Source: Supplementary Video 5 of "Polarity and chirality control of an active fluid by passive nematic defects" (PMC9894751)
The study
A cell-free system of purified proteins. Kinesin motors bound to a fluid supported lipid bilayer propel short (about 2 µm), stabilised microtubules in the presence of ATP. Short (about 0.8 µm) actin filaments, with methylcellulose as depletant, settle on top as a two-dimensional nematic layer (filaments share a local axis but have no head or tail direction). The layer contains points where orientation is undefined, called +1/2 and -1/2 defects. The authors ask how this layer affects microtubule motion.

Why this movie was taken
To follow individual microtubules close to defects. Grey is actin (Alexa Fluor 488 phalloidin); cyan is microtubules (Alexa 647). TIRF microscopy. Two panels are side by side, each apparently centred near one defect; probably -1/2 on the left and +1/2 on the right, but the caption does not say. The left panel is black at the end, presumably because that clip is shorter. Printed clock is min:s, 00:00 to 10:50, one frame every 5 s. Scale bars 5 µm.

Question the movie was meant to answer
How do individual microtubules move when they come near each defect, and does the surrounding actin change?

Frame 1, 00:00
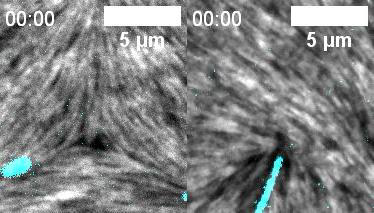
Kinesin motors anchored in a fluid lipid bilayer use ATP to step along stabilised microtubules. Part of each step is lost because the anchors slip in the lipid, and the rest pushes the microtubule forward. Above the bilayer, methylcellulose crowds short actin filaments into a dense nematic sheet. Actin has no motor of its own here, so it can only guide, resist or be pushed aside. The test is what a polar, self-propelled filament does where its surroundings offer no single direction, and whether its passage rearranges the actin.

The sheet is well aligned except at two singular points. At one, actin meets from three directions around a small, dark, triangular, actin-poor core, which identifies a -1/2 defect. At the other, actin arches around one side of the core and fans out on the other, giving the comet shape of a +1/2 defect.

A microtubule already lies in the fan with one end just behind the +1/2 core, parallel to the local actin. Nearly 4 µm is in view, so it is either longer than average or several in file. A shorter one, about 2 µm, lies roughly 5 µm from the -1/2 core, parallel to the flanking actin to within a few degrees. This alignment suggests guidance, but one frame cannot show direction of travel or any actin response.

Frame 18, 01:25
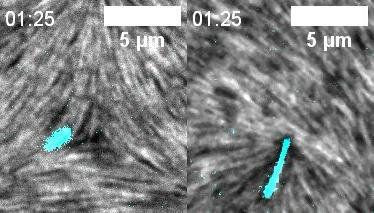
Kinesins drive both microtubules toward the defects, each along the local actin axis but in different styles. Near the -1/2 defect, the short microtubule glides about 3.3 µm in small steps, averaging roughly 40 nm/s, and its axis turns by 10-15° as the flanking actin curves toward the arm ahead. It is now within about 2 µm of the core, so it is steering around the side rather than crossing. Kinesin on rigid glass can move microtubules at about 950 nm/s [PMC3108588], so anchor slip in the lipid and actin drag probably both slow it, though ATP level could contribute.

At the +1/2 defect, the long microtubule makes one abrupt advance. It stands still for 35 s, jumps about 1.2 µm in the next 10 s (about 120 nm/s), and from 00:45 gains almost nothing more. Its whole length, about 4 µm, is now visible and moves as a unit. The jump carries its tip across the actin-poor core into arching actin that lies at about 70° to its path, a likely barrier.

Actin brightens at the tip as it arrives and is still bright there at 01:10, where before the jump the spot was dark. Filaments probably pile up or bend against the tip. The core also sits about 0.5 µm farther forward, a small local change; the -1/2 pattern is unchanged.

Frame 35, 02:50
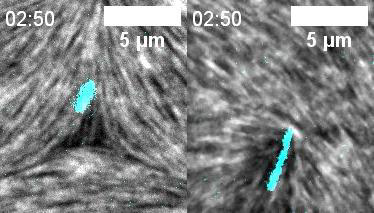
Actin steers the microtubule around the -1/2 defect. The microtubule glides another 3.3 µm at about 38 nm/s, almost pausing only from 02:30 to 02:45, and turns roughly 25-30° more. It skirts the actin-poor core and heads into the next arm, still close to parallel with its neighbours. The curved flank gives it a continuous lane, so kinesin thrust need not break through any crossing actin. The three-armed pattern persists behind it.

At the +1/2 defect, the long microtubule stays almost stationary until about 02:20, held against the transverse arch. It then moves forward about 0.6 µm as a rigid unit, at about 20 nm/s, turning only 2-3° and not into the arch. Kinesins along its length are probably still pushing, with anchors slipping during the stall, until the actin yields.

Bright actin lies at the tip through most of the stall and curves tightly around it by 02:45-02:50, while an actin-poor strip lines the shaft. Individual bright patches come and go, but their recurrence at this one spot suggests that the microtubule bends and compacts the arch locally. The point where the actin axes converge does not follow this small advance, so the defect itself has not visibly moved here.

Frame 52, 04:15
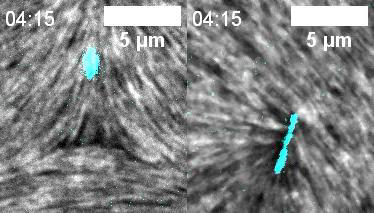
The microtubule near the -1/2 defect leaves the core behind and settles into the arm where the two flanks merge. It glides about 1.4 µm by 03:20 (roughly 45 nm/s) and loses its last 20-25° of tilt as it joins the arm's axis. It then slows to about 15 nm/s, nearly pausing from 03:30 to 03:45, although actin still runs parallel to it. Denser actin or fewer engaged kinesins could explain the slowing. The triangular core stays in place, so this passage has not displaced the defect.

At the +1/2 defect, the arch holds the long microtubule almost still until about 03:45. It then pushes forward about 0.7 µm in 30 s, hardly turning. Bright actin recurs at its tip through the stall and appears ahead of it after the advance, now strengthening the case for local compaction. Flanking actin converges on the shaft and the actin-poor core reaches forward beside it, so the defect is probably being pushed along. Slow yielding of the arch, with kinesin anchors slipping meanwhile, would produce this stall and advance.

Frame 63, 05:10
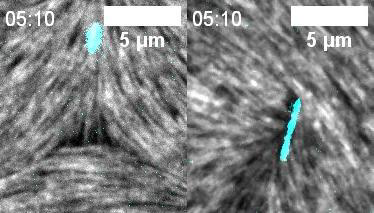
Actin keeps the short microtubule on the axis of the arm it entered, and kinesin returns it to nearly its earlier speed. It glides about 1.3 µm by 04:45 (roughly 40 nm/s), slips back 0.4-0.5 µm in the next 5 s, regains that by 04:55 and ends about 6 µm past the -1/2 core. Front and rear retreat together while the surrounding actin stays in place, so this is the filament moving. Kinesin steps one way only, so its motors probably let go or slipped briefly. No arch lies across its path here, so such a slip does not require one. The core remains in place.

At the +1/2 defect, the arch gives way quickly and then resists again. The long microtubule surges about 0.6 µm in the first 10 s, drops back about 0.3 µm, then regains this and creeps 0.3-0.4 µm beyond, turning by only a few degrees. Its tip does not turn along the transverse actin: bright bent actin repeatedly reappears just ahead, while a dark, actin-poor pocket sits beside the advanced tip.

The actin axes now converge beside the shaft, well behind the tip, so the microtubule has pushed past the singular point as well as shifting it. The pocket is probably a gap that the tip opens as it wedges filaments apart.

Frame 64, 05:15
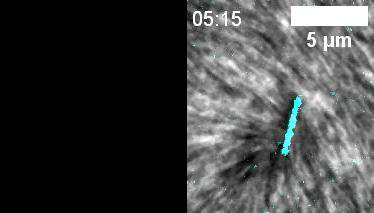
The record of the -1/2 defect ends here, so its last visible state stands as the outcome: the short microtubule was steered around the core into one arm, and the three-armed actin pattern survived its passage. Nothing can be said about its later path.

At the +1/2 defect, the transverse arch still resists the long microtubule. Kinesin moves it forward by about 0.2-0.3 µm in 5 s and its axis barely turns. The tip gains slightly less than the rear, but a stabilised microtubule should not shorten this way, so that difference is probably uneven signal at its ends.

Bright actin still lies across and beside the tip, consistent with a compressed arch. The actin-poor pocket looks shallower than 5 s earlier as filaments shift around it, yet the strip along that flank of the shaft is still among the darkest parts of the sheet. The microtubule is therefore still keeping filaments apart on the side where they meet it steeply.

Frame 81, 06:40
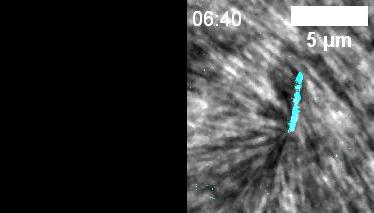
The long microtubule pushes forward again and partly outruns the +1/2 defect. It gains about 1.6 µm in 85 s, averaging near 18 nm/s, in a stall-and-slip rhythm. It creeps until 05:30, advances about 0.8 µm by 06:00 with a small backward slip on the way, almost halts until 06:25, then moves another 0.5 µm. Its rear gains about the same distance, so it moves as one rod, turning only about 5°. It does not take up the arch's direction.

The convergence of the fan also shifts forward, by roughly 0.6 µm, so it covers less than half the microtubule's advance. It lay beside the shaft at the start of this interval and now lies close to the rear. The microtubule is therefore threading through the defect while the pattern follows only partly.

Bent filaments still pass around its tip, with bright actin recurring there, and the flank where actin meets the shaft steeply stays actin-poor. Kinesin thrust probably bends and displaces arching actin until it yields, with anchors slipping during stalls. Spontaneous defect drift could also contribute, since no microtubule-free control is shown.

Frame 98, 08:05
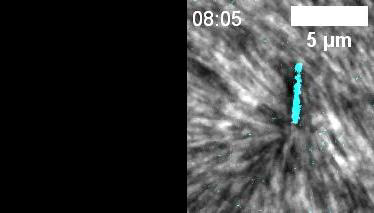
The long microtubule briefly loses its grip and slides backward. It gains little until 07:20 and reaches its farthest point at 07:25. By 07:35 the whole rod, tip and rear alike, has slid back about 1 µm, while the surrounding actin stays in place and an actin-poor channel lies open ahead of the withdrawn tip. That argues against image drift. It regains most of this ground by 07:40, about 0.75 µm in 5 s (about 150 nm/s), and all of it by 07:45.

Kinesin steps one way only, so something other than stepping carried the rod back. Bent actin may have recoiled and dragged slipping, lipid-anchored motors with it. Alternatively, enough motors may have let go for the rod to slide thermally along the channel it had cleared. Nothing here reports motor binding or actin tension, so the frames do not decide between them. The fast return suggests the vacated channel offered little resistance.

Net progress is only about 0.6 µm in 85 s, roughly 7 nm/s, with a turn of about 5°. The actin convergence hardly moves and stays near the rear. With so little net movement, this interval says more about weak motor hold than about defect transport.

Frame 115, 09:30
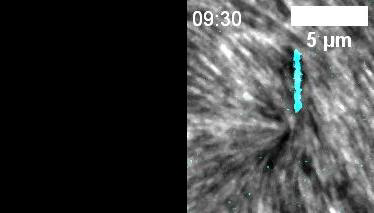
Kinesin thrust carries the long microtubule slowly farther through the former arch. It gains about 0.4 µm by 08:20 and perhaps 0.2 µm more by 08:50, then nearly stalls until about 09:20. The rod advances about 0.8 µm overall, roughly 10 nm/s. Filaments no longer pile up brightly at its tip as they did earlier, so compression ahead of the tip explains this slowness less well. Drag along the shaft or few engaged kinesins could contribute.

Between 09:15 and 09:30 the rod turns about 5° as its tip swings into the actin-poor pocket that had flanked it, leaving a dark strip on its opposite side too. The tip probably shifted into space offering little resistance, and this also brings it slightly closer to the direction of the actin ahead.

Behind the rear, flank actin still converges, but now more than 1 µm back, with a thin strand along the vacated track. The convergence has not followed this latest advance, so defect and microtubule are not rigidly coupled: the actin may relax with a lag, or part of the pattern may be a wake.

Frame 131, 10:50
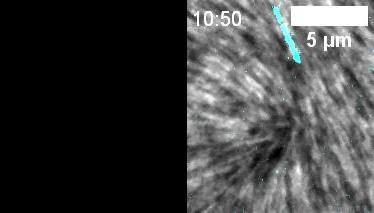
The long microtubule breaks away from the +1/2 defect and takes up the local actin axis. Kinesin carries the whole rod about 3.1 µm in 80 s, near 40 nm/s and comparable to the short microtubule's average near the -1/2 defect. After a 0.5 µm step by 09:35, it makes two surges (about 1 µm each, around 100 nm/s) separated by a near-halt, then fades to a crawl after 10:30. It turns about 20-25° progressively, until it lies within roughly 10° of the actin beside it. Resistance probably fell once it could run between filaments rather than push across them.

The actin convergence barely moves, so the gap to the microtubule's rear grows from just over 1 µm to about 4.5 µm. Any earlier joint movement was therefore partial and temporary. Actin flanking the vacated track lies at a steeper angle than the original arch did, roughly 25-30° closer to the microtubule's path. The passage may have left this local realignment, although a forward shift of the defect would produce some of it by itself.

The +1/2 defect outlasts the passage, after holding the microtubule back for minutes; the -1/2 defect diverted its shorter one with only brief pauses.

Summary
Kinesins in a fluid bilayer push polar microtubules, losing some thrust as their lipid anchors slip, while a passive actin nematic sets the easy directions of travel. Near the -1/2 defect, a short microtubule followed curved actin around the core at about 40 nm/s (00:00-02:50). It joined the next arm by 04:15 and stayed there until the record ended at 05:10, slipping back once for a few seconds at 04:50, while the three-armed pattern stayed in place. At the +1/2 defect, a microtubule about 4 µm long jumped from the fan across the core into arching actin (00:35-00:45) and stalled. It then advanced by stall and slip, slid back about 1 µm between 07:25 and 07:35, and recovered within 10 s. After 09:30 it broke away at about 40 nm/s along local actin. It turned roughly 20° toward the arch by 08:05 and 45° by 10:50. The actin convergence moved forward by about 1.5-1.8 µm, mostly before 07:00, while the microtubule moved about 10 µm: it passed from the tip, along the shaft, to behind the rear.

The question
Largely answered for these two filaments. Actin steers the microtubule around the -1/2 core without crossing it (00:00, 02:50). At the +1/2 defect, the microtubule meets arching actin at about 70°, stalls, pushes slowly through and realigns only gradually (02:50, 05:15, 08:05, 10:50). Both defects survive. Local actin does change: filaments brighten at the tip from 00:45 and recur there until about 06:40, an actin-poor strip lines the shaft, and the former arch ends 25-30° steeper. Whether the microtubule caused the reorientation or moved the defect is unproven without a microtubule-free control. In another recording from this study, several microtubules gather at a +1/2 core for about two minutes and then leave along one side of the arch while that core also shifts by several micrometres. So holding at the core recurs, but the slow push through the arch seen here is not the only outcome. One microtubule per defect, of unequal length, cannot show that defect type alone explains the difference.

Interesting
1. The long microtubule slides backward by about 1 µm before 07:35, against its direction of travel. Bent actin may store elastic energy that drags slipping motors back, or motors may detach and let the rod slide thermally. The retreat is clear, but the cause is not. A brief slip of 0.4-0.5 µm by the short microtubule at 04:50, with no arch ahead, favours weak motor hold as at least part of it. Faster imaging with labelled kinesin, at varied actin density or lipid fluidity, would test it.

2. Actin beyond the +1/2 core lies more steeply at 10:50 than at 00:00, with a darker strip along the vacated track at 10:30. One microtubule may leave an aligned path that guides later ones. The reorientation is measurable, but confidence in the cause is low to moderate, because spontaneous reorientation or the forward shift of the defect could look similar. Mapping actin orientation with and without microtubules, then following later arrivals, would test it.

3. The dark -1/2 core nearly doubles in area between 00:00 and 02:50 as the microtubule passes, then shrinks partway back within about 10 s. Passage may temporarily clear filaments from a core, where packing is already poor. Confidence is low, since about half the growth came in the first minute, before the microtubule was close, and the core fluctuates from frame to frame. Measuring core area and actin intensity across many passages and undisturbed defects would test it.

